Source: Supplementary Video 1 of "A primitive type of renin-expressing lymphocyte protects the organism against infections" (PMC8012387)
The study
The authors trace mouse cells that express, or once expressed, the renin gene Ren1 outside the kidney, in blood-forming tissues and the peritoneal cavity, and test how such cells from the peritoneal cavity respond to bacteria.

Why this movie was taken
It is the live-imaging part of the bacterial experiments. Cells washed from the peritoneal cavity of adult Ren1dcre/+;mTmG reporter mice were incubated with live E. coli (strain DH5α) carrying a CFP plasmid, and time-lapse pictures were taken. Green (GFP) marks cells that express or once expressed Ren1, and their descendants; the authors refer to these as GFP+ B-1 lymphocytes. Red should be the tdTomato of cells without that history, and blue the CFP of the bacteria; these two colour assignments are inferred from the methods and frames. One field in a single panel, 22 frames. The frame interval, total duration and scale are not given, and no clock or scale bar is visible in the two frames examined.

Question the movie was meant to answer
How do the GFP+ cells behave over time in the presence of live bacteria, and do they interact with them?

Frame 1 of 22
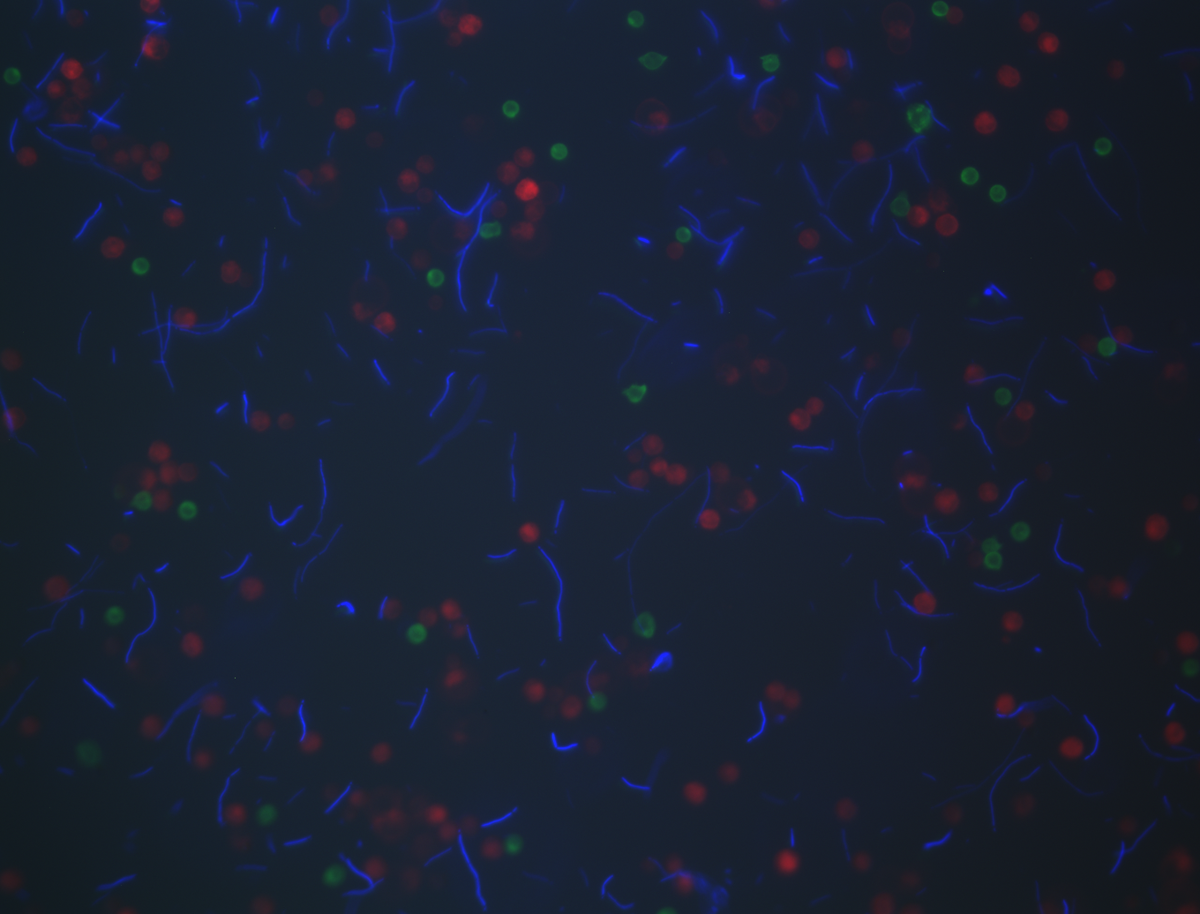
Lymphocytes washed from the mouse peritoneal cavity share a dish here with live E. coli. In these mice, every cell starts with membrane-targeted tdTomato; Cre made from the Ren1d locus permanently switches it to membrane GFP, so GFP reports a Ren1 history inherited by descendants, not current renin expression. The authors identify the GFP+ cells as B-1 lymphocytes. In other work, B-1 cells make natural IgM (PMC3309018) and show macrophage-like phagocytosis (PMC4386919). The experiment asks whether this lineage moves toward, holds or engulfs bacteria.

At the start, GFP+ cells are a scattered minority among tdTomato+ cells, which probably include other lymphocytes and macrophages. Most GFP+ cells are round with a brighter rim, as expected for membrane GFP in resting lymphocytes. A few are angular or drawn out, including one with a pointed corner, suggesting that they are remodelling their cortex. Several tdTomato+ cells are already damaged: a dim body carries one or more thin-walled, balloon-like membrane spheres. Most CFP+ bacteria are about one lymphocyte diameter long, but a minority reach three or more, so they have probably elongated without dividing or stayed linked in chains, which would make them hard to engulf. One elongated GFP+ cell lies against a long bacterium, but overlap in a single widefield image cannot establish binding, and no uptake is evident.

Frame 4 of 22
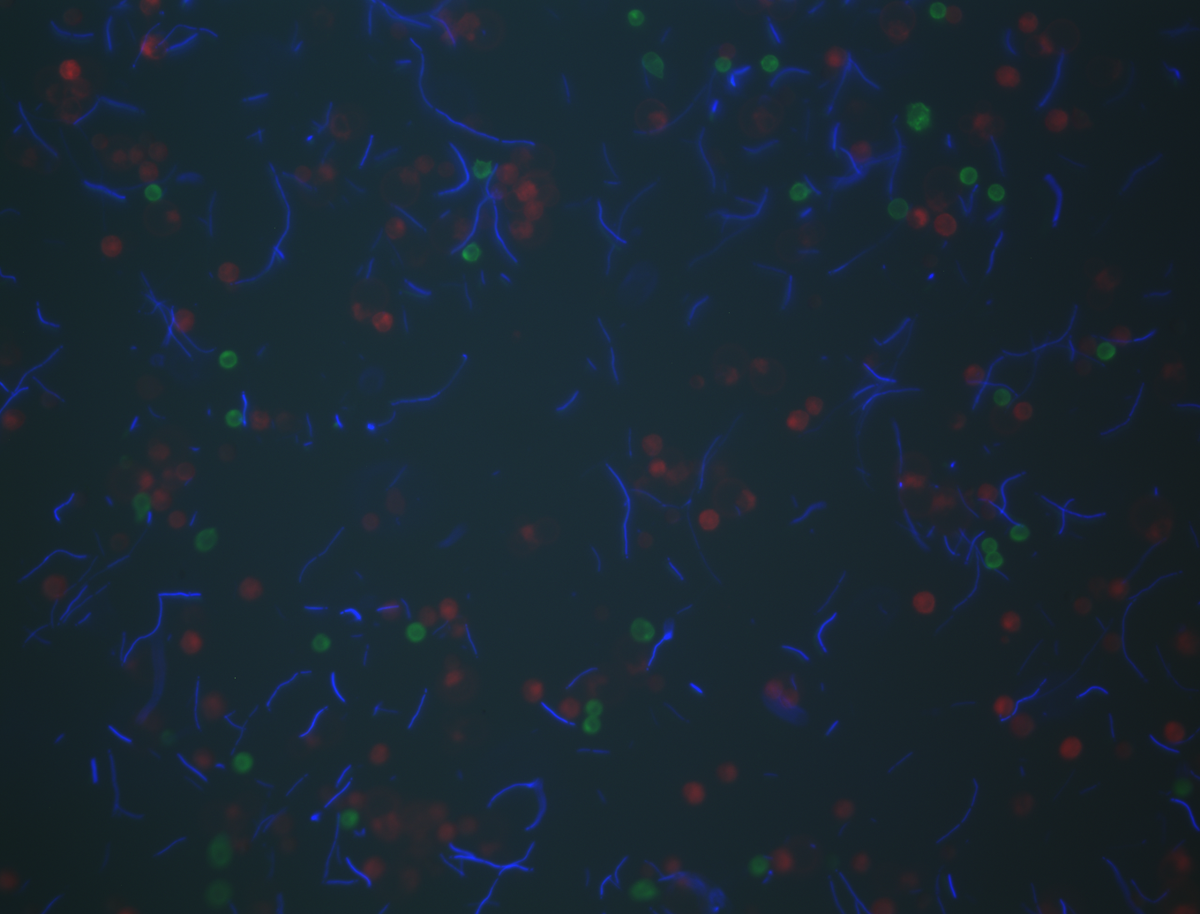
The tdTomato+ cells now begin to die or fail in large numbers: over these three steps about 25 settled ones go, each within a single step, from a bright compact body to a dim remnant bearing thin-walled membrane balloons. Nearby intact cells keep their brightness, so this is not bleaching. In other work, such balloons accompany loss of membrane integrity in pyroptotic and necroptotic macrophages (PMC6294780); bacterial products, culture stress or light damage could be the cause here.

The GFP+ cells do not show this ballooning. Some stay in place, while others travel several cell diameters, among them a pointed cell that probably accounts for a track reaching a group of bacteria. Many of these mobile cells shift in roughly the same direction from scattered starting points, which fits loosely attached cells carried by fluid better than chemotaxis toward separate bacteria, although crawling cannot be excluded without a time scale.

The GFP+ cell first seen against a long bacterium moves about three diameters along the bacterial filaments and changes from elongated to rounded to spiky, with several short, pseudopod-like points. A second GFP+ cell edges up to the same filaments. The contact lasts through every frame, so adhesion is possible, perhaps through surface IgM or other receptors, but no engulfment is visible.

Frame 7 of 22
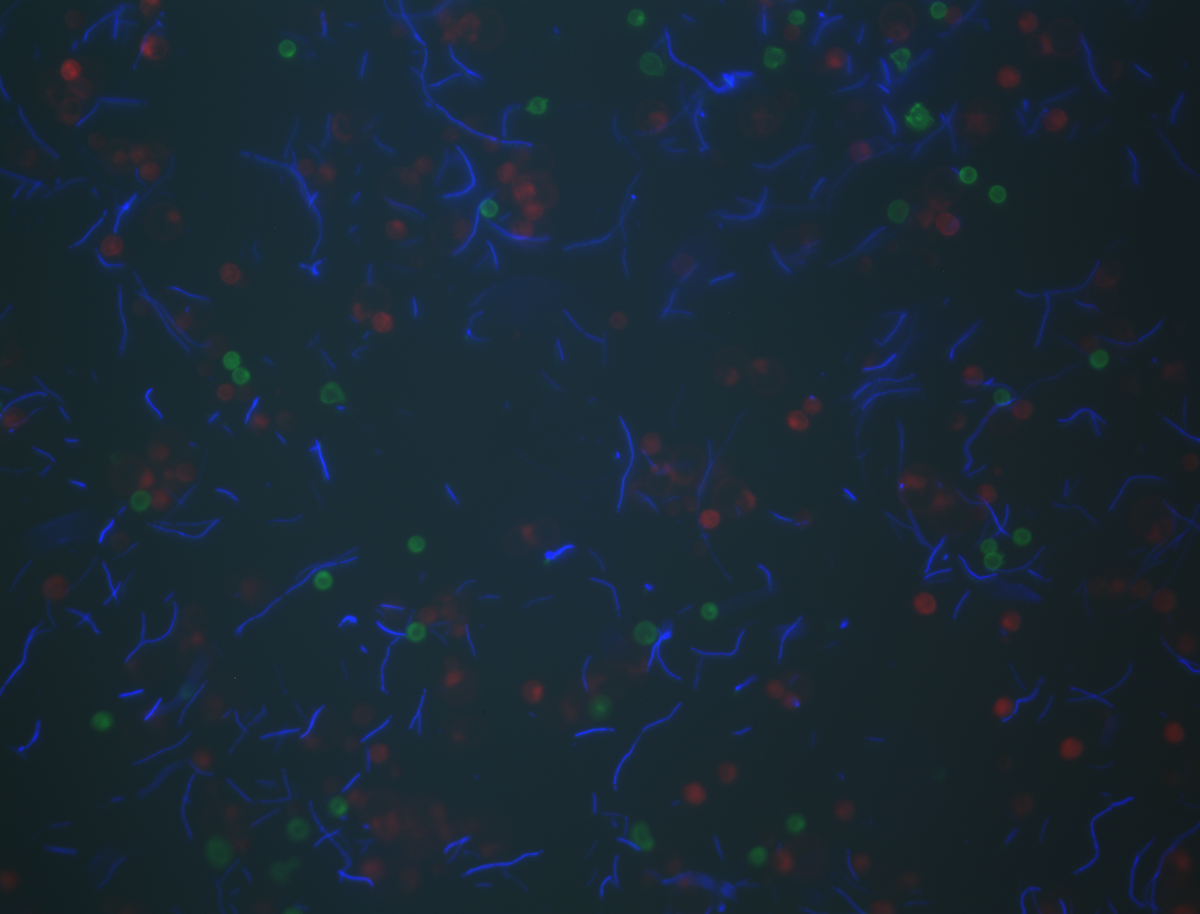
The GFP+ cells continue to divide into settled cells and travellers, and the travellers still share one general direction. A tdTomato+ cell follows a similar course to rest near a GFP+ pair, which strengthens the case for fluid carrying loosely attached cells, though crawling remains possible. The spiky GFP+ cell among the filaments crosses another long filament and then leaves, while the second stays nearby, so I would downgrade the earlier suggestion of firm adhesion to transient contact.

About ten more settled tdTomato+ cells collapse in single steps into dim bodies with membrane balloons. One GFP+ cell may do something similar: after its partner separates and moves past nearby bacteria, the cell left behind turns in one step from a compact disc into a broader, fainter one without a sharp rim. Sudden swelling or rising out of focus could explain this; no balloon is resolved.

Cell contacts differ too. Another GFP+ cell leaves the side of a short bacterium, meets a stationary GFP+ cell early in the interval and stays with it. A pointed traveller slows sharply while changing outline, suggesting cortical remodelling, perhaps with new attachment. Another traveller now lies along a long bacterium, but there is no clear CFP uptake.

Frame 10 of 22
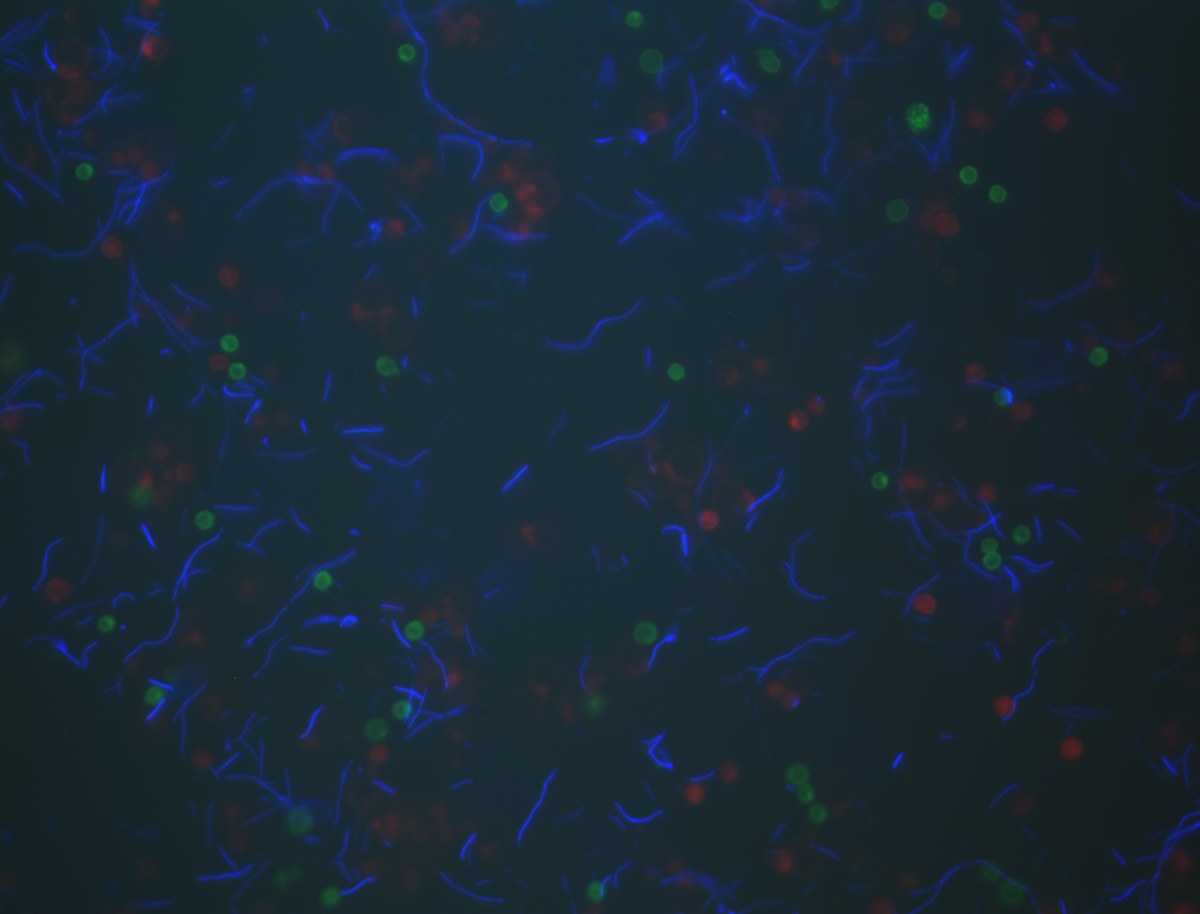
GFP+ cells now show more clearly how drifting and capture differ. One round cell crosses an open gap in three nearly equal steps along an almost straight path, passing bacteria without turning, which suggests passive carriage. A second starts on a parallel course at similar speed but slows abruptly beside a tdTomato+ cluster with filaments, so contact there probably brakes it.

Contacts with bacteria also vary in duration. The cell lying along a long bacterium stays with it in every frame while others drift past, though adhesion to the dish could also hold it. Another traveller stops beside short bacteria and remains there. A stationary cell ends overlapped by a bright CFP patch, but this could be a bacterium lying above or below it. Three separate GFP+ cells gather into a touching row, while an older pair draws apart.

Cell damage continues. About fourteen more settled tdTomato+ cells collapse into ballooned remnants. Some settled GFP+ cells also lose their compact form, but more gently: one near the upper edge, small, round and bright until recently, is now jagged, about a quarter wider and a third dimmer, while another that was pale and angular has smoothed into a large, pale disc. Swelling after loss of cortical tension would explain both, since a neighbouring compact GFP+ cell keeps its size and brightness.

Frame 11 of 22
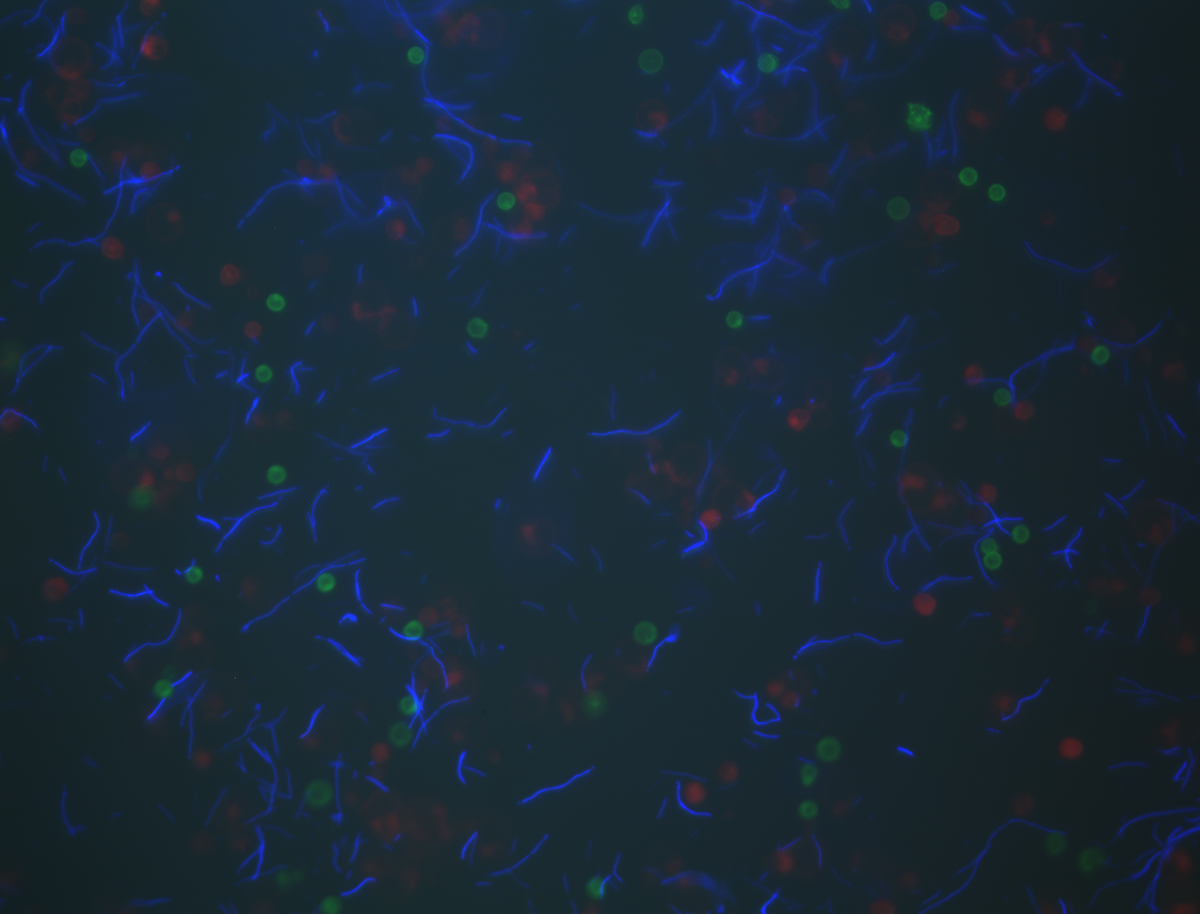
The shared drift now pulls several cell contacts apart, so most of them were weak. Two GFP+ cells and a tdTomato+ neighbour leave the same spot in roughly the same direction but by different distances. Other round GFP+ cells travel several diameters the same way, and some bacteria shift with them, which further favours fluid carriage over chemotaxis. The three-cell row also opens as its largest member moves off, so that grouping was probably brief crowding.

The stationary GFP+ cell overlapped by a bright CFP patch has lost it, which argues against uptake and suggests a bacterium passing above or below. By contrast, the cell beside the long filament barely moves and keeps its partner, though both may be held by the dish. One traveller now meets a short bacterium.

A large, patchy GFP+ cell becomes more jagged in place, probably through cortical remodelling or blebbing.

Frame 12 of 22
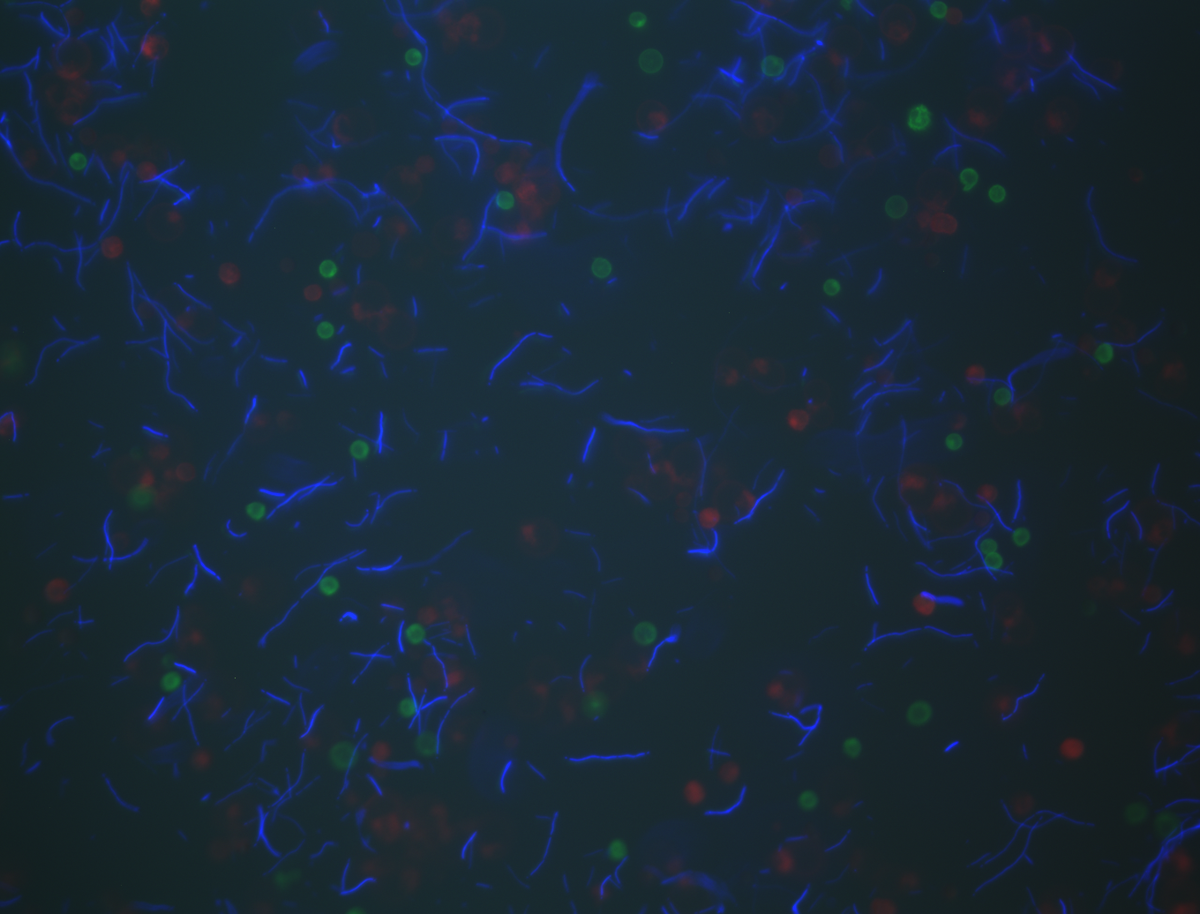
The shared flow, rather than pursuit of bacteria, still carries the loose GFP+ cells. Many travel several diameters in roughly one direction, while nearby filaments shift similarly. Their unequal distances probably reflect height in the fluid or drag on the dish. The former three-cell row now disperses completely: the largest cell goes far, the second follows a shorter distance and the third barely moves, as expected of weak contacts.

The GFP+ cell beside the long filament stays almost still, but the filament's far end swings and slides relative to it. The two therefore are not rigidly joined; a flexible point contact or simple proximity could explain the association. Another nearly stationary GFP+ cell loses its overlap with CFP and now sits between two short bacteria, so uptake is again unsupported.

Cell shape and integrity also change. A settled GFP+ cell that had been compact and round through every earlier frame now pushes out a small knob, with no bacterium at that point, so this is a bleb or protrusion not prompted by visible contact. The large jagged GFP+ cell rounds up with a brighter rim, suggesting that its blebs or ruffles are drawing in. Three tdTomato+ cells collapse into ballooned remnants.

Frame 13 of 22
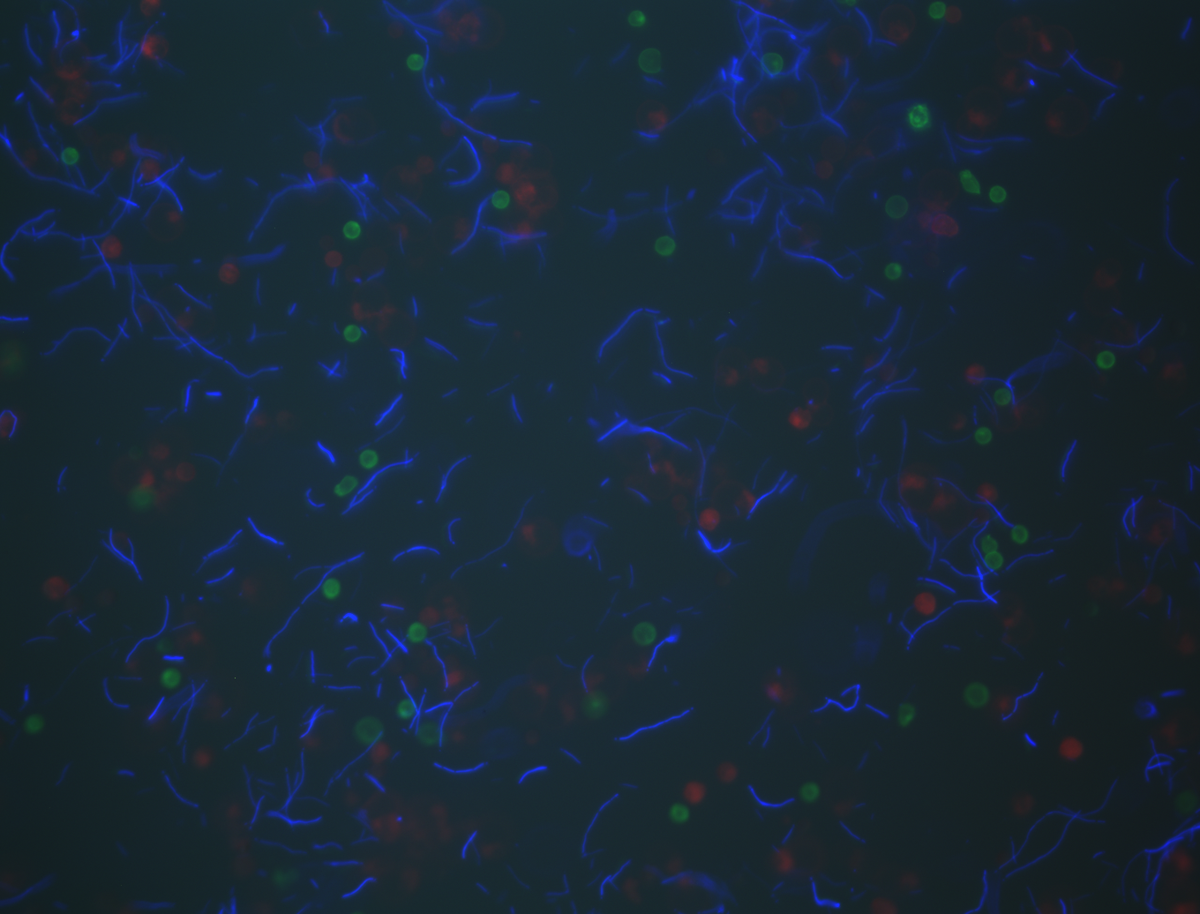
Fluid flow still appears to be the main force moving loose cells: a round GFP+ cell and its tdTomato+ neighbour shift almost in parallel by similar distances, and several other GFP+ cells move in roughly the same direction. A bent bacterial filament in the open gap goes the same way, even farther than a nearby GFP+ cell, so the cells are not clearly pursuing bacteria.

Cell shape, however, changes independently of drift. The nearly stationary GFP+ cell that had put out a small knob is now drawn out with a tapered end, so the protrusion has grown and the whole cell is deforming, while its GFP+ neighbour stays round. No bacterium lies at the taper. What is probably another cell travels with its neighbouring filament and becomes elongated or two-lobed beside it. Contact may deform it, but shared flow could explain the joint movement.

The longest-lasting cell–filament pair remains in place with its geometry nearly unchanged; attachment to the dish still cannot be separated from binding. No GFP+ cell clearly takes up CFP+ bacteria.

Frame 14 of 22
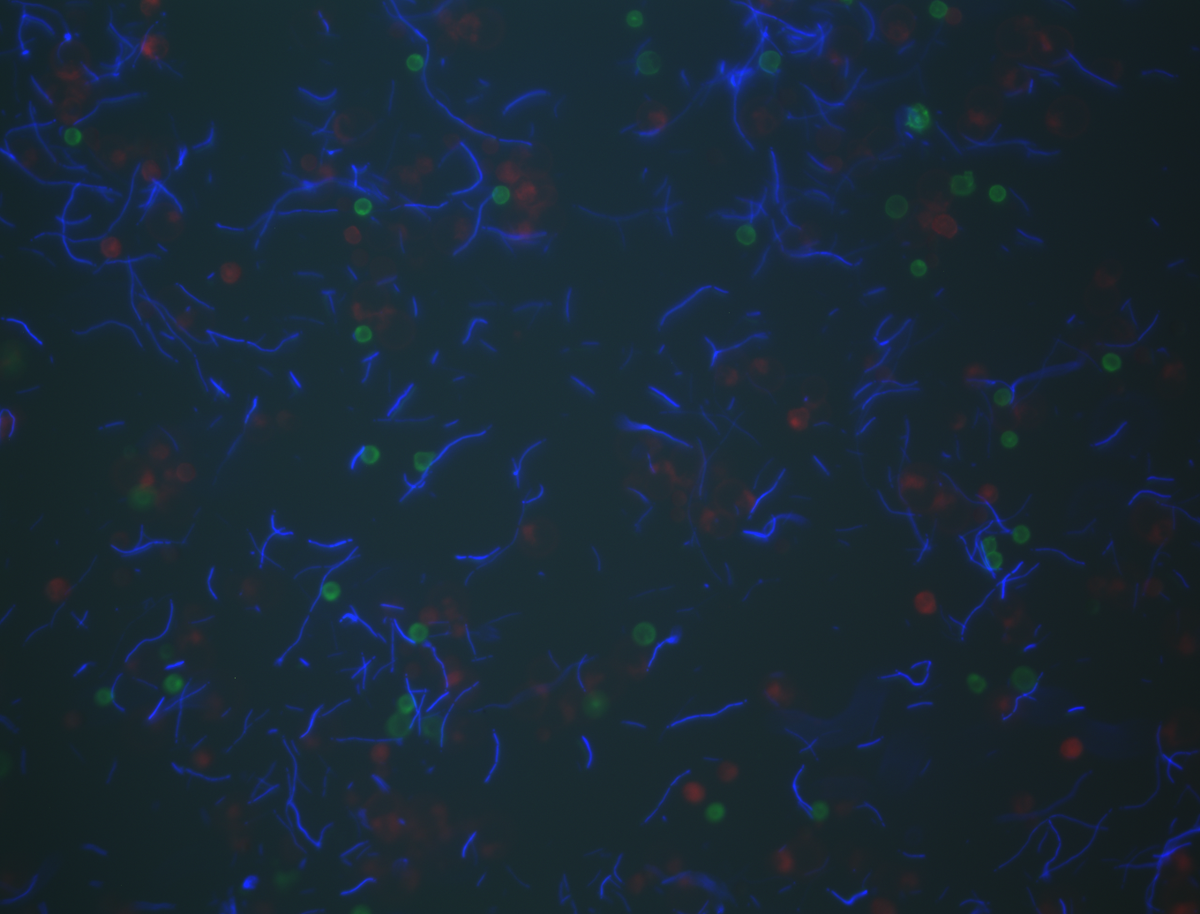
The common flow carries a GFP+ cell and its long filament together over several cell diameters with their spacing nearly unchanged, while the cell's former GFP+ neighbour stays put. The cell remains lobed where it meets the filament, so tethering is plausible. However, a separate filament and another GFP+ cell in the open gap travel almost as far in roughly the same direction, and passive co-drift could preserve the pairing without any bond.

The GFP+ cell left behind now has a short bacterium against its rim, probably one brought by the flow and checked on contact. The CFP remains mostly outside the cell, which fits surface contact rather than uptake. Lower in the field, another GFP+ cell drifts several diameters up to a curved filament that was already lying there.

The drawn-out cell draws its taper back into a broader body with small bumps, so that extension was reversible. The large jagged cell acquires a CFP haze, but out-of-focus bacteria could produce this. In the cluster across the open gap, the brightest remaining tdTomato+ cell collapses in this one step into a dim body with membrane balloons, while GFP+ cells elsewhere keep sharp rims.

